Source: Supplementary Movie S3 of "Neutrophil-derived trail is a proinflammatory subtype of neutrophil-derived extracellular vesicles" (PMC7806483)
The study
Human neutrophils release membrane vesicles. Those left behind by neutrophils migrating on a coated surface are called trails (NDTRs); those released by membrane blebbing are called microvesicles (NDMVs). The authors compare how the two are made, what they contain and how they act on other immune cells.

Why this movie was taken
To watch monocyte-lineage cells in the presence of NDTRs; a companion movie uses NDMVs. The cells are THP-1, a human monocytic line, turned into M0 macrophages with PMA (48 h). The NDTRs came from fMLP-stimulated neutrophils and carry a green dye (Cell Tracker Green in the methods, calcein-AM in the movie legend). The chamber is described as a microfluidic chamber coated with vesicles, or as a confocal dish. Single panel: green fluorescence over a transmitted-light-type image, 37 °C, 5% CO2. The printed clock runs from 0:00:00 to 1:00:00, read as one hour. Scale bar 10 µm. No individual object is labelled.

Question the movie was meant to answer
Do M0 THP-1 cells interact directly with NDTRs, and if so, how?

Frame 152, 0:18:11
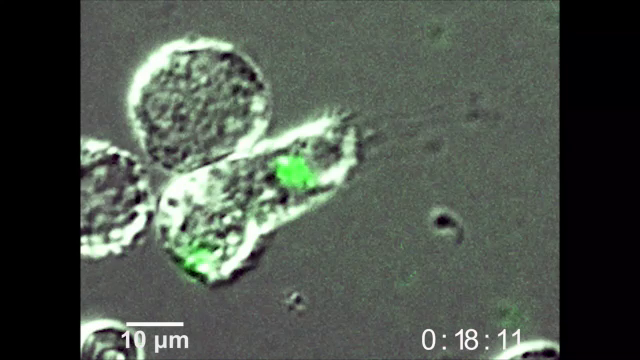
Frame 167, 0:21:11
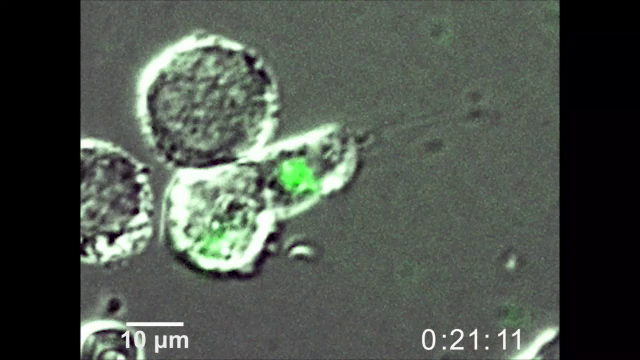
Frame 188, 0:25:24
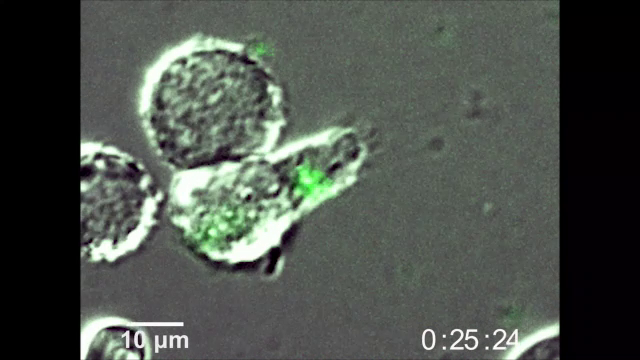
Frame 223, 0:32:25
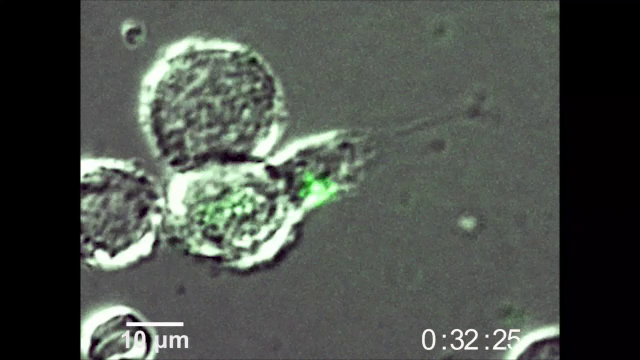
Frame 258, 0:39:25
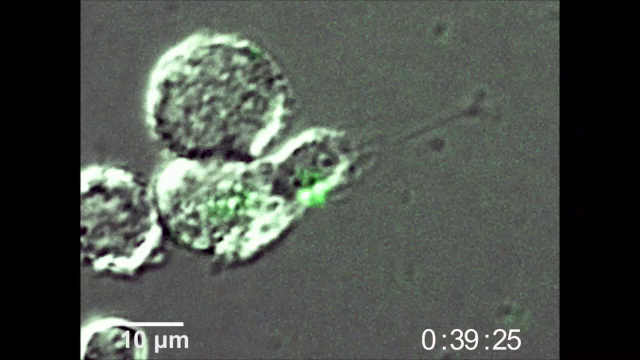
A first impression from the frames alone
One macrophage sorts two pieces of neutrophil material to different fates. Seen: the second body is drawn in from the front, turns granular by about 23 min and stays central. The first remains one deformable patch, ends at the outer edge of the cleft, is stretched into a string near 52-53 min and regathers by 57:40. Inference: one load is engulfed and the other held on the surface, or the two differ in composition (a vesicle clump versus a weakly enclosed fragment). Because both are in the same cell under the same light, this is an internal comparison. One optical plane cannot prove either side of the membrane.

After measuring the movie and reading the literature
Two meals, two fates in one macrophage
In 1 of 1 filmed macrophage-like cells that met two clumps of neutrophil material, the clump met at the front was drawn in and broke into grains while an earlier clump that settled on the cell moved to its rear neck and stayed in one piece, but the film cannot show why, or whether that piece was ever inside.

One cell, two loads: that is the whole count. The tests that would settle the biology, a membrane marker in depth, a quencher for outside material and many cells, cannot be run here, and the one available comparison of processing, fading, shows no difference between the loads.

A macrophage-like THP-1 cell meets two green bodies from neutrophils, and they end differently. That much is real in the pixels. The word 'sorts' goes further than the film allows.

The second body lies on the glass until the cell's front reaches it at about 15 minutes. By 23-30 minutes its light covers more than twice the effective area (1260 to 3000 px2) and its peak has dropped to about a third, while the summed signal falls by about a fifth. It broke up and spread. The grains stay in the middle of the cell. The microvesicle movie shows the same sequence after front contact, 1 of 1, so this half is ordinary uptake, and Figure 4A marks it.

The first body arrives out of focus over the cell at 1.5-3 minutes, appears at its left edge, travels roughly 8-12 um toward the rear, and later moves forward with the cell. The cell holds it, not the glass. It never spreads (1376 to 975 px2). From about 41 minutes it sits at the cleft between body and tail, in some frames outside the body's bright rim. The 'string' is a brief elongation near 53:48, partly hidden by a bright edge.

Several results cut the claim. The first body is display-saturated over half its area until 22 minutes, so its early smoothness means nothing. Both bodies fade alike, and the second faded and shrank even before it was touched, so the first body's shrinkage is not biology. In the microvesicle movie material also drifts rearward after front uptake, so a rear position does not prove surface holding.

My preferred reading is that the front body was engulfed and fragmented, while the first was bound, swept rearward and left outside or partly enclosed. A closed compact compartment in the neck is almost as likely, and the bodies may simply differ. Arrival site, time and composition cannot be told apart in one cell.

The paper prints the first body unmarked and says only that cells 'merged' with vesicles. The nearest opened result is the worm study in which most engulfed vesicles fragment and 7% never do (PMC10023159); stalled engulfment (PMC2991294) and cargo sorting (PMC13645013) are also known. What remains new is this single example, useful as a warning that 'uptake' may include material held at the surface.

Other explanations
1) Both inside, load 1 a compact compartment confined in the neck that did not break up: about 35%. For: within neck outline at 8-25 min, moves with the cell, same fading. Against: final position at or beyond the edge.
2) Load 1 is a different kind of object (tougher or larger fragment), so composition and not site decides: about 40%, not exclusive. Both loads look about 6-7 um across with blur and saturation included, well above the 1.2 um filter stated in the methods for NDMVs and vehicles, so they are probably clumps or fragments.
3) The tail lobe is a separate cell or a piece pulling off, so load 1 lies between two bodies: about 15%. For: a full rim separates body and lobe from about 42 min. Against: one continuous neck at 8-20 min.
4) Load 2 smeared over or under the cell without entry: about 15%. Against: grains gather centrally and move with the body.
5) Display artefact: saturation explains load 1's early smoothness but not the difference in extent, which lasts after desaturation: under 5% as a full account.

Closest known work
Nearest opened: PMC10023159 (passages): large neuronal vesicles engulfed by worm hypodermis break into many small vesicles before degradation, and 7% (N=118) never do. Same: engulfed bodies fragment, a minority stay whole. Differs: worm, hours to days, markers used.
PMC13645013 (passages opened): apoptotic cells at the macrophage surface or intact inside, with fragments from an earlier feed; bacteria sorted from apoptotic material. Differs: unlike cargoes, marked and counted.
PMC2991294 (passages opened): states that phagocytosis ends in complete uptake or a stalled cup, and that incomplete ligand coating gives partial uptake. Differs: beads, opsonin, modelling.
PMC5261003 (passages opened): Rab17 diverts degraded efferocytic cargo. Differs: different cargoes, after uptake.
PMC7806483 (source; passages and Fig 4 opened): same cell; uptake only.
PMC2736656 was not in the open collection, so not read.
What is left as new: one example of two neutrophil trail bodies with different fates in one macrophage-like cell, not found in the searches, which covered titles and abstracts of open papers only.

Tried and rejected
Spliced or repeated frames as cause: only regular duplicates. Load 1 stuck to the glass: rejected, it moves both rearward and forward with the cell. Differential digestion or quenching: no difference in fading, though clipping limits this test. Plain green threshold merged loads with DIC texture and was replaced. First tracker lost load 1 where bright pixels were masked; its sizes were not used. 'Stretched into a string' reduced to a brief elongation partly masked by a bright edge. Front load enters and disperses: found again in S4.

